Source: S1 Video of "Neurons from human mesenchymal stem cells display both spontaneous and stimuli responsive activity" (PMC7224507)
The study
The authors treat human bone marrow mesenchymal stem cells, from a cell line and from healthy donors, with a one-step neuronal induction medium (growth factors including EGF, bFGF, FGF-8, BDNF and NGF, plus dbcAMP and IBMX, in serum-free Neurobasal/B27). They then test the cells' markers and function.

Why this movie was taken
It is part of the functional test of induced cells from the cell line (UE7T-13), which the authors call hMd-Neurons. Living cells were loaded with the calcium dye Fluo-4 (green, brighter when calcium rises) and filmed in induction medium on a spinning disk microscope, with no chemical or electrical stimulation. There is a single panel. The paper gives day 5 to day 18 of induction for calcium imaging; the exact day of this movie is not stated. The printed clock, read as minutes and seconds, runs from 0 to 04:59.858, so frames are about 0.7 s apart on average if evenly spaced. Scale bar 20 µm.

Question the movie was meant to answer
Does the calcium signal in individual cells change over time without stimulation, and if so, in which cells and with what timing?

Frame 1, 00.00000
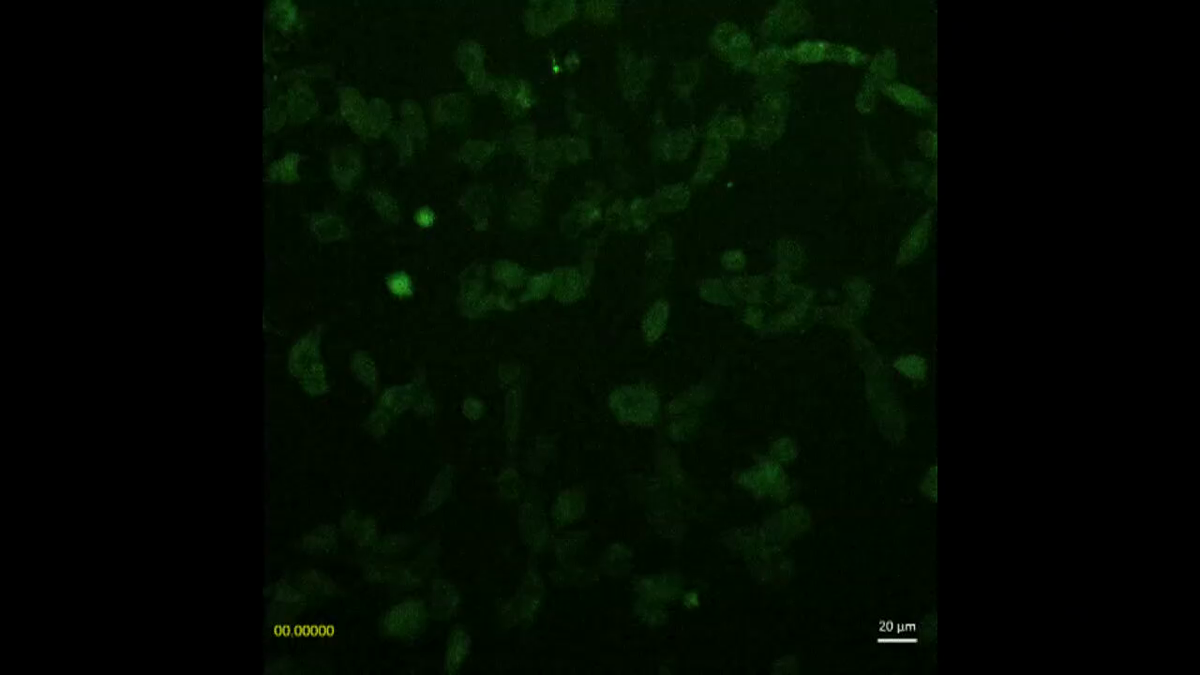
These are human marrow stromal cells of the UE7T-13 line, pushed toward a neuron-like state by growth factors plus dbcAMP and IBMX, which keep cAMP signalling high. At rest, pumps in the plasma membrane and endoplasmic reticulum hold a cell's cytosolic calcium near 100 nM. A transient occurs when calcium enters through membrane channels or leaves the stores through IP3 or ryanodine receptors, and the pumps then clear it. Fluo-4 reports those rises, so the movie asks which cells produce them unprompted. A transient alone would not prove neuronal firing: in other work, undifferentiated marrow stromal cells also oscillate spontaneously, largely through IP3-driven store release.

At the start, most cells are dim, consistent with low resting calcium. They are rounded to spindle-shaped, many clustered in contact, where signals could pass between neighbours; long thin neurites are not evident in the dye signal. Two small, compact cells, about 10–15 µm across, and an elongated cell in the upper right group stand out as brighter. They may hold higher calcium, but Fluo-4 is not ratiometric, so thicker cell bodies or heavier dye loading could look the same, and the compact ones could also be stressed or dying. Only change over time can separate these.

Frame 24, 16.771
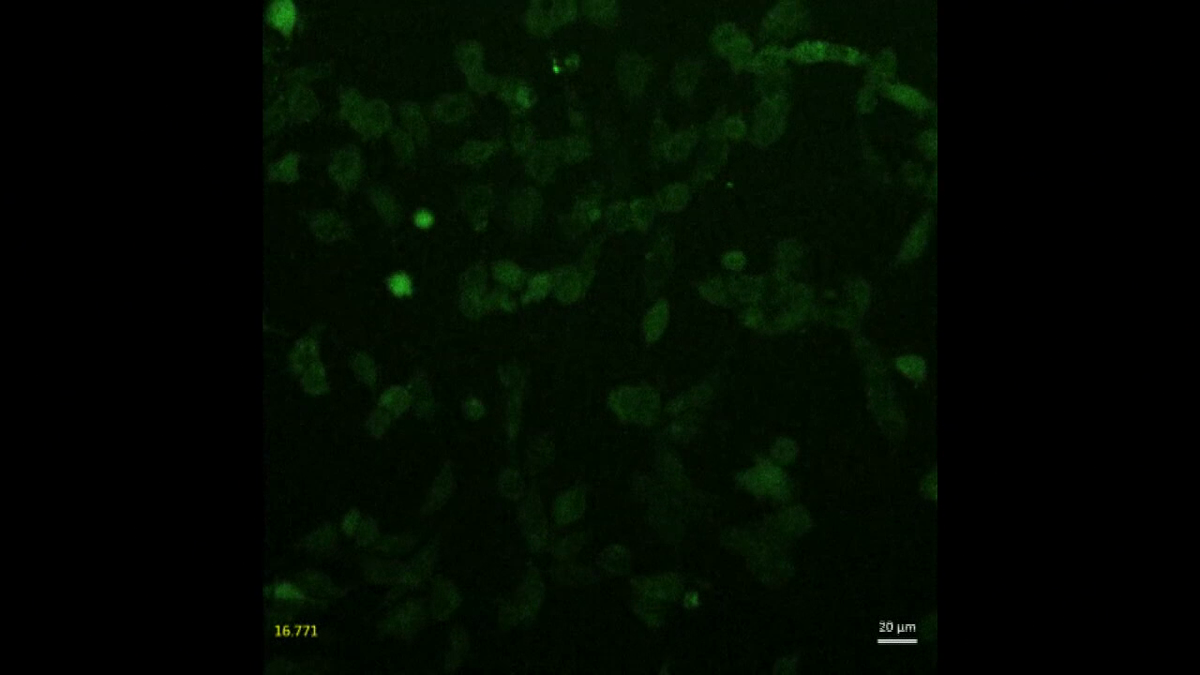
Individual cells are now raising cytosolic calcium without a stimulus, each on its own schedule. The cell at the upper left corner begins a slow rise within the first few seconds, climbs steeply from about 8 s and peaks near 15 s, so by 16.8 s it is just past its maximum. A small cell in the lower left cluster peaks at about the same time and starts to fall, while a flatter cell at the left edge below it rises later, mostly after 10 s, and is near its peak. Their immediate neighbours stay dim, so no wave is passing through these contacts.

Two cells near the bottom left and one in the upper central chain fade over the same seconds. Bleaching should dim neighbours too, so these cells are probably clearing calcium from rises that began before filming; they were not simply at rest at the start.

Rises lasting several seconds fit IP3-driven store release, perhaps with store-operated entry, better than single action potentials, though bursts could summate. The two bright compact cells show no transient, which favours a static cause such as thickness, dye load or sustained high calcium.

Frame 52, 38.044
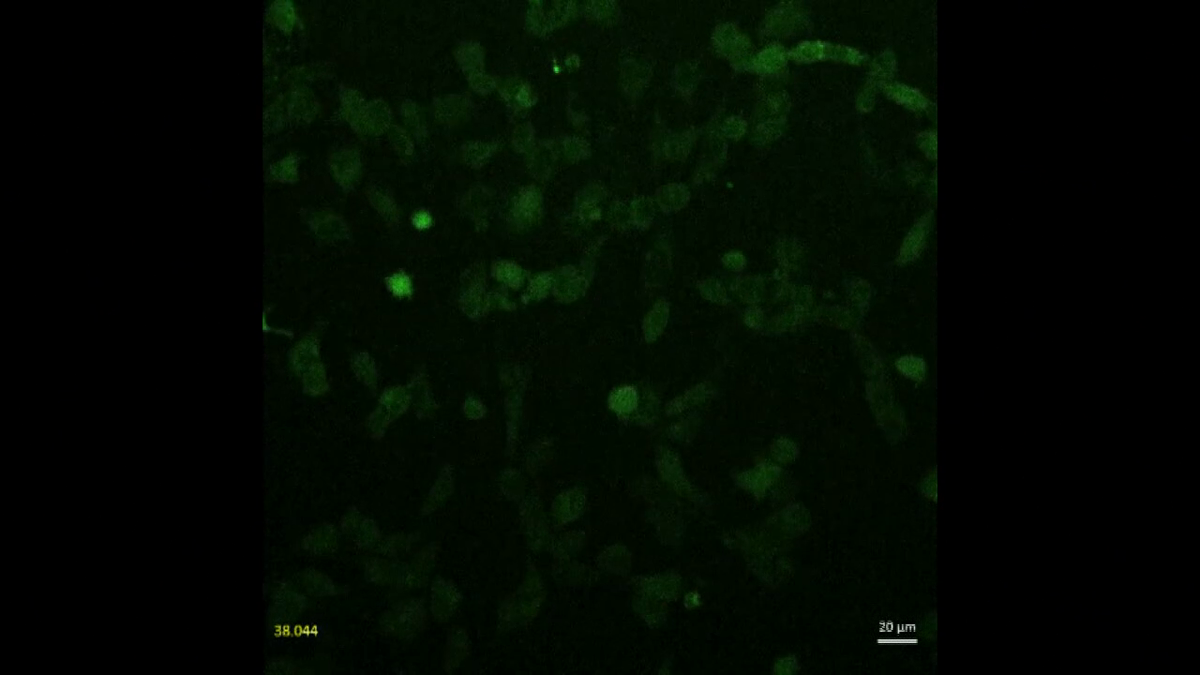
Calcium in single cells now completes the full cycle of release and clearance, and new cells take over as earlier ones recover. A cell in the left group starts to rise by about 23 s, is bright by 26.6 s and is nearly back to baseline by 38 s. A cell in the upper central group peaks at about the same time, but over 100 µm away with quiet cells between, so this is probably coincidence. The earlier risers at the lower left have returned to baseline, and the upper left corner cell is fading.

By 38 s other cells have switched on, including one of a touching pair near the centre whose partner stays dim, so strong gap-junction spread is unlikely there. A faster rise than fall fits channel-driven calcium entry or release followed by slower pumping, but does not identify the source.

A thin, branched process at the left edge also lights up, so at least one cell does have fine processes, which were too dim to see well at the start.

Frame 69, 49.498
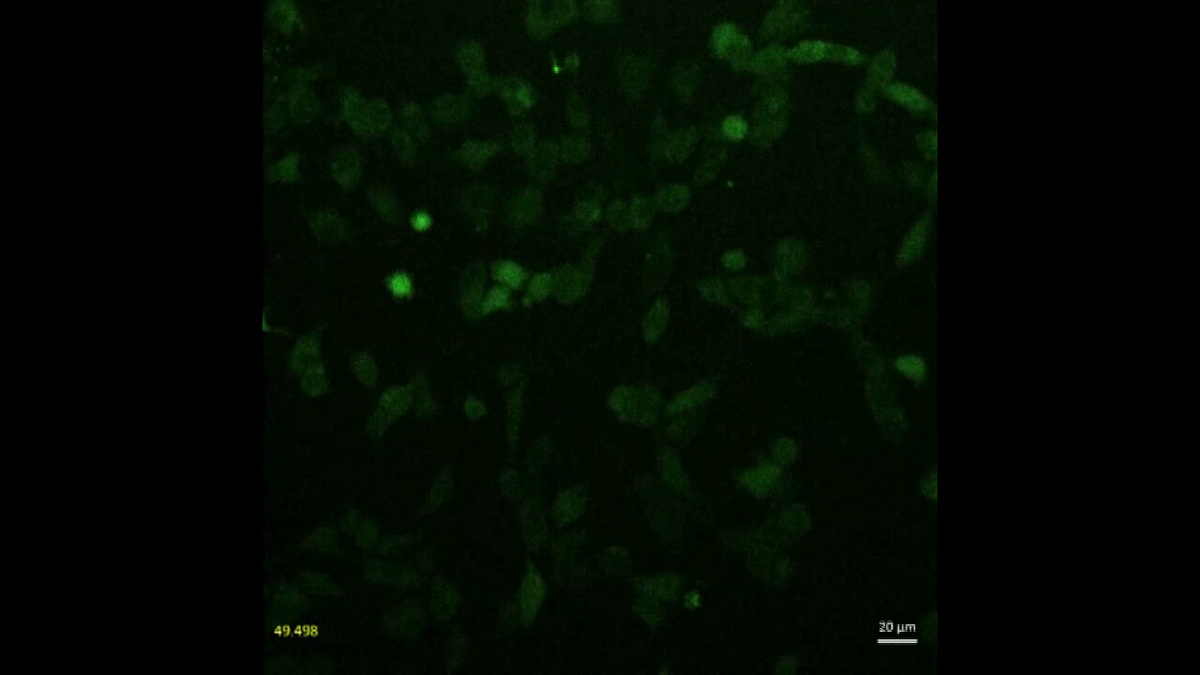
Calcium release keeps moving from cell to cell, but two touching neighbours now rise together. In the tight cluster left of centre, a small dim cell brightens mostly after about 45 s, while the already brighter cell against it climbs further; the other members change little. This is the first hint here of local coupling, which weakens the earlier case for fully independent cells. IP3 or calcium crossing gap junctions, or released ATP acting on purinergic receptors, could link them, but one coincident pair could be chance.

Elsewhere timing still looks private. In the upper right group, one cell rises from about 44 s while the cell touching it fades. A round cell just below that group rises only in the last few seconds.

The bright cell of the central pair declines over roughly 6–10 s, as expected if SERCA and plasma membrane pumps clear calcium gradually. The upper central cell stays raised until about 45 s, then falls, so transient length differs between cells.

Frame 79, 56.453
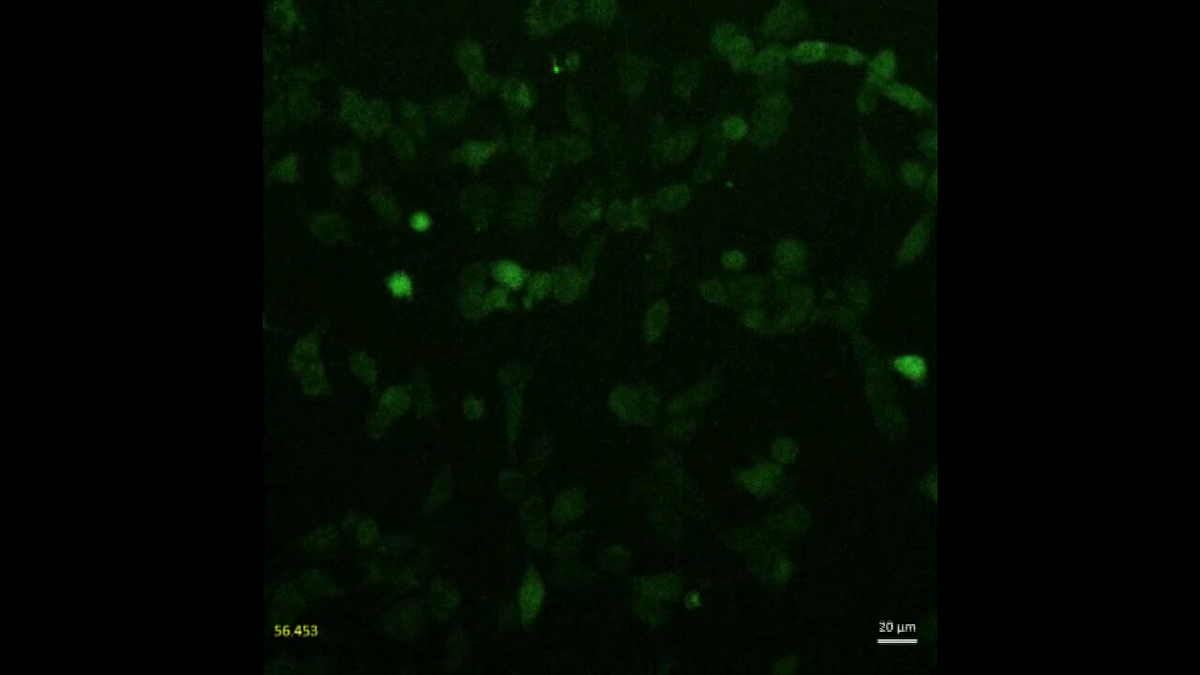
Calcium rises are still being handed over between scattered cells. In the pair left of centre, the lower cell has begun to clear, by roughly a third of its rise, while its upper neighbour is still near its peak. The two started almost together, so a shared trigger remains possible, with slightly different release or clearance in each cell.

The strongest new rise is in a compact cell near the right edge, well below the upper right group. After a slow creep from about 46 s it climbs steeply from about 53 s and is close to its peak, while the elongated cell beside it stays dim. A slow foot followed by a steep upstroke is what IP3-driven release often looks like in other cells, where local release builds until it becomes regenerative. Another right-edge cell, higher up, rises from about 53 s, and a spindle cell near the bottom is up by 51 s and stays raised.

The round cell below the upper right group clears gradually over about 5–7 s, again slower than it rose. The branched process at the left edge also dims, so its earlier brightness was probably a calcium transient.

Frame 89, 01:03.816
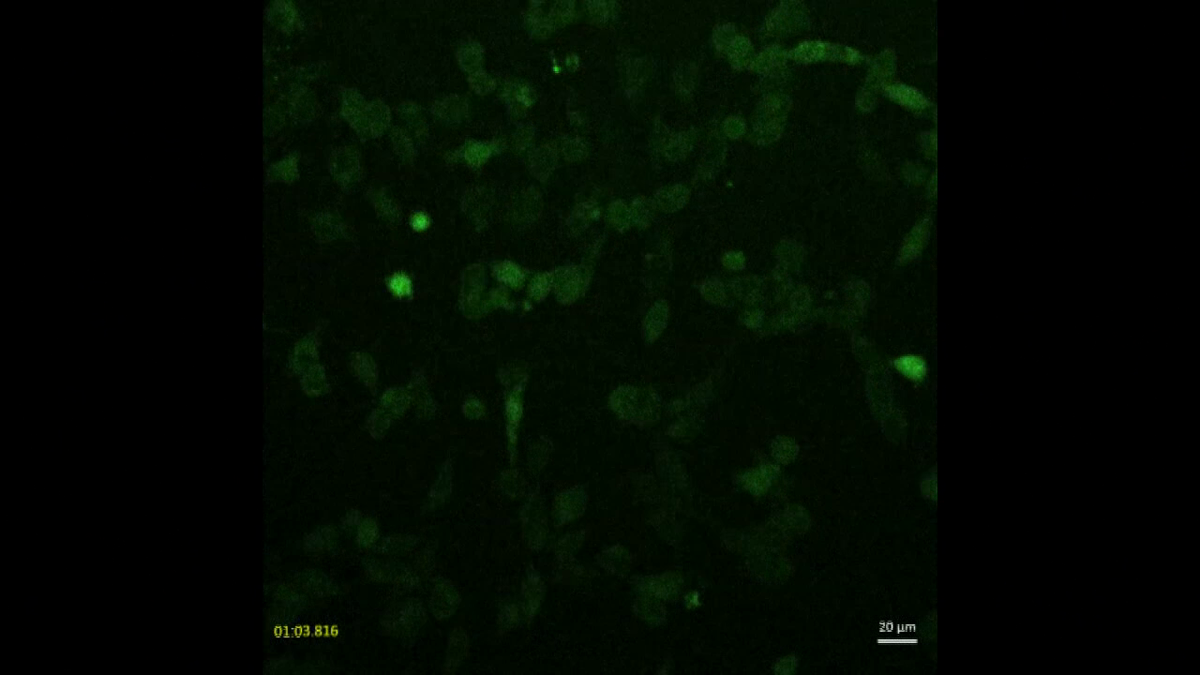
Calcium clearance dominates this interval, while one new cell switches on. Both members of the pair left of centre lose their signal, the lower passing its half-way point at about 60 s and the upper at about 63 s. They rose within about a second of each other and clear within a few seconds of each other, which is compatible with a shared trigger but equally with two unrelated transients. The spindle cell near the bottom falls close to baseline by about 62 s, and a cell in the upper right group, the round cell at the top of the right-hand cluster and a small one near the right edge also fade.

The new rise is in a tapered cell below the central cluster: it starts around 60 s, is clear by 61.4 s and persists at 63.8 s, reaching into the narrow lower process while nearby cells stay dim. Calcium therefore rises through much of this cell without visibly recruiting its neighbours.

The compact right-edge cell peaks at about 58 s and has already started down, with roughly three quarters of its rise left at 63.8 s. Pumping is therefore overtaking release or entry within seconds, even in this strong responder.

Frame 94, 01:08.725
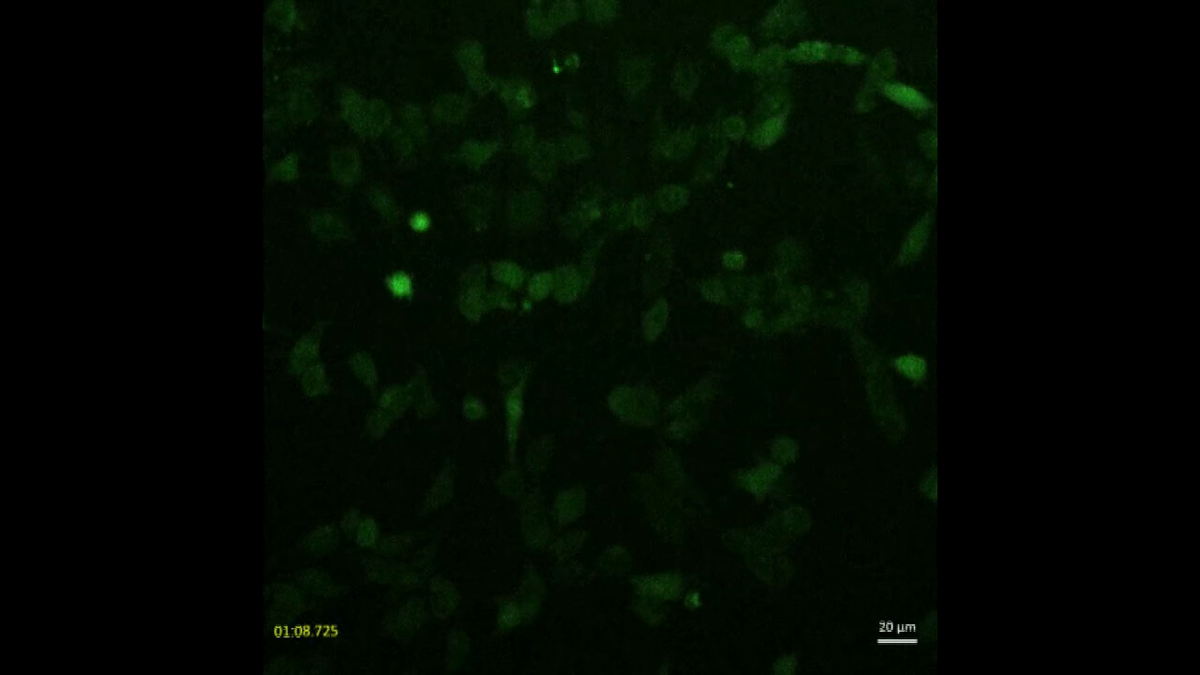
Calcium release starts in one more cell while several earlier risers clear. The new responder is an oval cell below the upper right group. It brightens from about 66.7 s, is clearly up by 67.5 s and is higher still at 68.7 s. The cell touching it above stays dim, and the small round cell beside it is just finishing its own recovery, so this contact again shows no obvious spread. A cell near the bottom rises weakly in the last second or two.

The compact right-edge cell keeps clearing and passes below half of its rise at about 67 s. It can therefore pump calcium out, which makes irreversible overload in a dying cell less likely and an ordinary transient more likely. A spindle-shaped cell in the upper left fades mostly before 66.7 s. The tapered cell, by contrast, remains raised more than 7 s after its rise, probably through continued release or store-operated entry rather than one brief spike.

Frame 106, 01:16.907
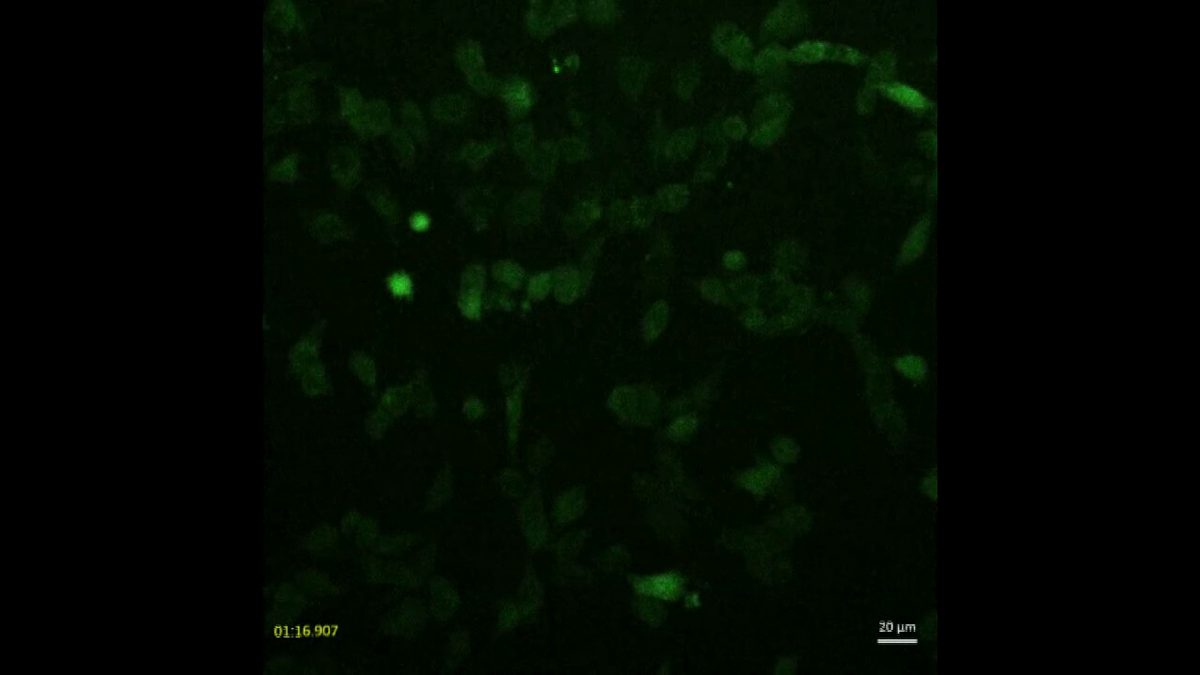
Three more cells raise calcium within a few seconds of each other while earlier responders recover. In the cluster left of centre, one cell rises by about 71.6 s. A cell near the bottom, already rising weakly, climbs to a high level over the same seconds, but lies about 170 µm away, so a shared signal is unlikely. A small oval cell right of centre follows by about 72.8 s, while the larger round cell beside it barely changes.

In the left cluster, the cell touching the new riser from above brightens more weakly and slightly later. This could be limited local spread through gap junctions or ATP, but the change is small. All three main responders remain raised several seconds later, again suggesting sustained release or entry.

The tapered cell clears gradually after a transient of roughly 15 s, and the oval cell below the upper right group recovers after about 8–9 s, mostly past 74 s. Each cell's balance of release and pumping probably sets its duration. A cell in the upper central chain starts brightening at the end.

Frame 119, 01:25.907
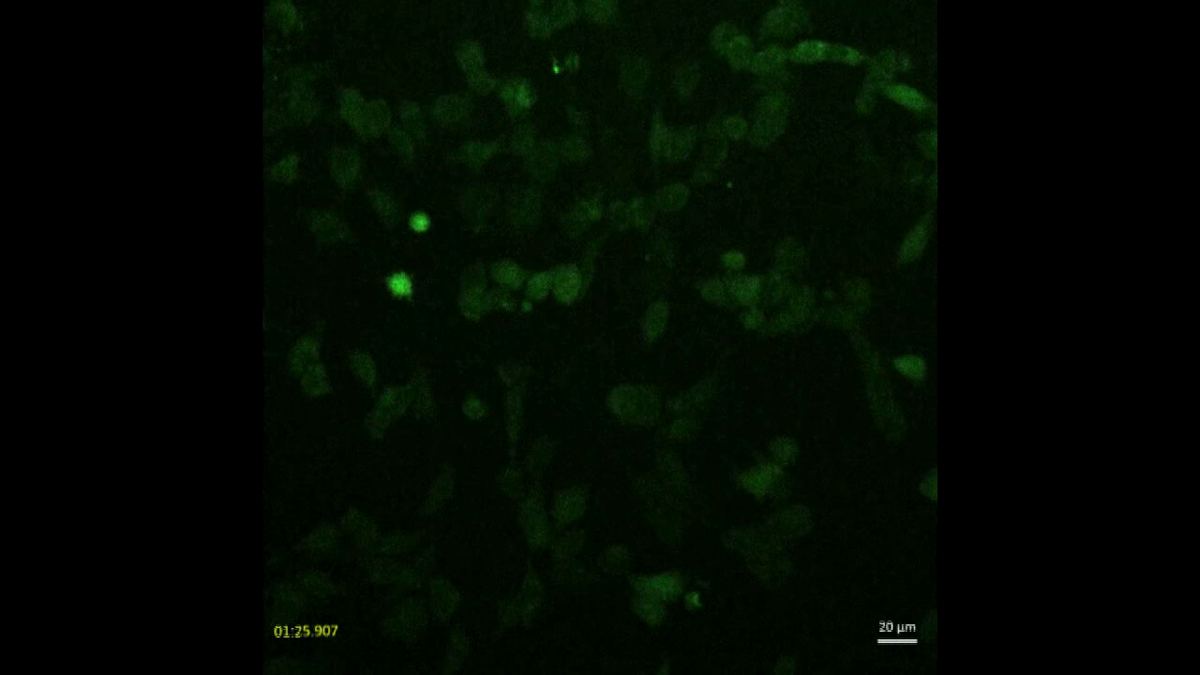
Two touching cells near the bottom raise calcium one after the other, with a long delay. The bright upper cell clears progressively while the dim cell pressed against its lower side rises at about 76–80 s, roughly 7 s after its partner. It peaks near 81 s and is already fading by 86 s, when the two look similar. This could be another hint of coupling. Direct gap-junction spread usually takes a second or so per cell in other systems, so slow recruitment by IP3 or ATP is possible, and so is coincidence between two independently active cells.

The earlier responder in the cluster left of centre returns near baseline by about 82 s, and the small oval cell right of centre clears more gradually. The upper central chain cell also loses signal.

Three cells switch on between about 84 and 86 s: one in the cluster left of centre, one in the right-hand cluster and one in the upper middle. They lie about 90 µm apart with quiet cells between, so independent release is likelier than a travelling wave.

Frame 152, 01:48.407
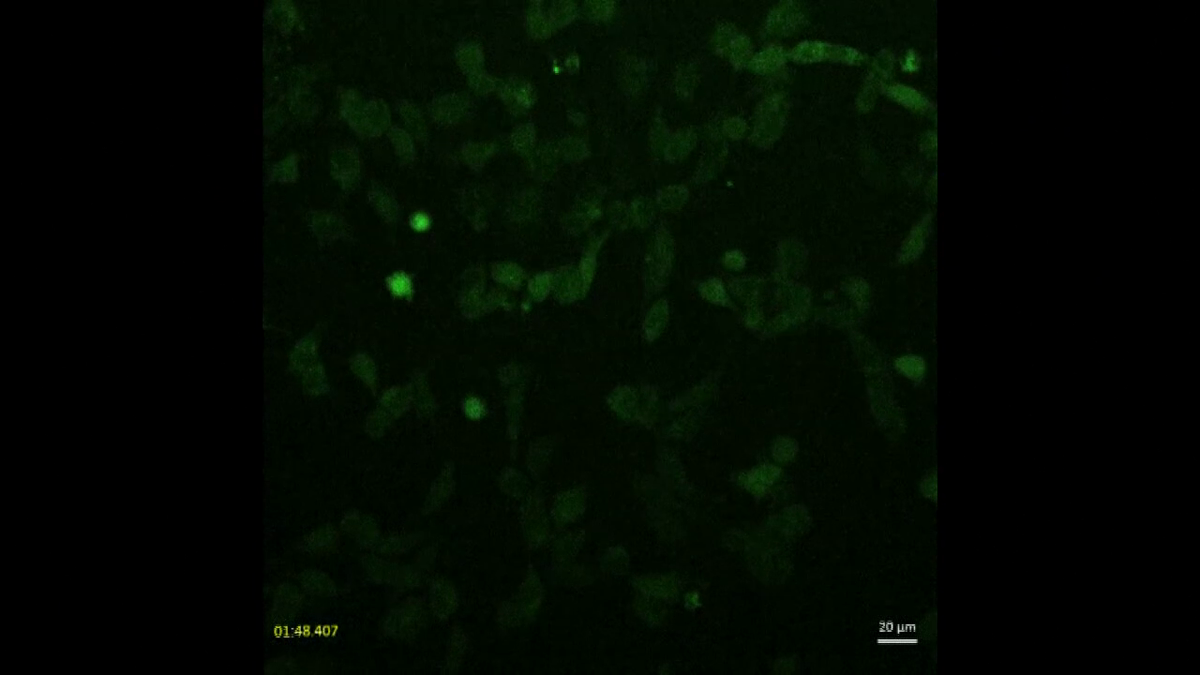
Single cells keep cycling calcium here, and an isolated cell shows that contact is not required. The small round cell below the left-of-centre cluster, touching no visible neighbour, creeps up from about 94 s, then climbs steeply from about 104 s to a high level by 108 s. Its own store release or calcium entry probably drives this, though a diffusible signal such as ATP remains possible.

In the left-of-centre cluster, the rightmost round cell peaks around 90–93 s and largely clears by 101 s. The tapered cell against it becomes clearly bright only at 105–108 s, after that peak. So long a lag argues against direct spread. An upper-left cell is raised from about 90 to 97 s, and a flatter one nearer the left edge around 97 s; both recover.

The bottom pair clears, weakening neither explanation for its delayed sequence. By 108 s a long, dim cell near the centre and the leftmost right-cluster cell also switch on; the brighter spindle cell below the long one does not. A small granular body appears beside the upper right group from about 85–93 s where no cell was visible. It shifts as it settles, so it is probably a floating cell or fragment coming into focus, not a calcium rise.

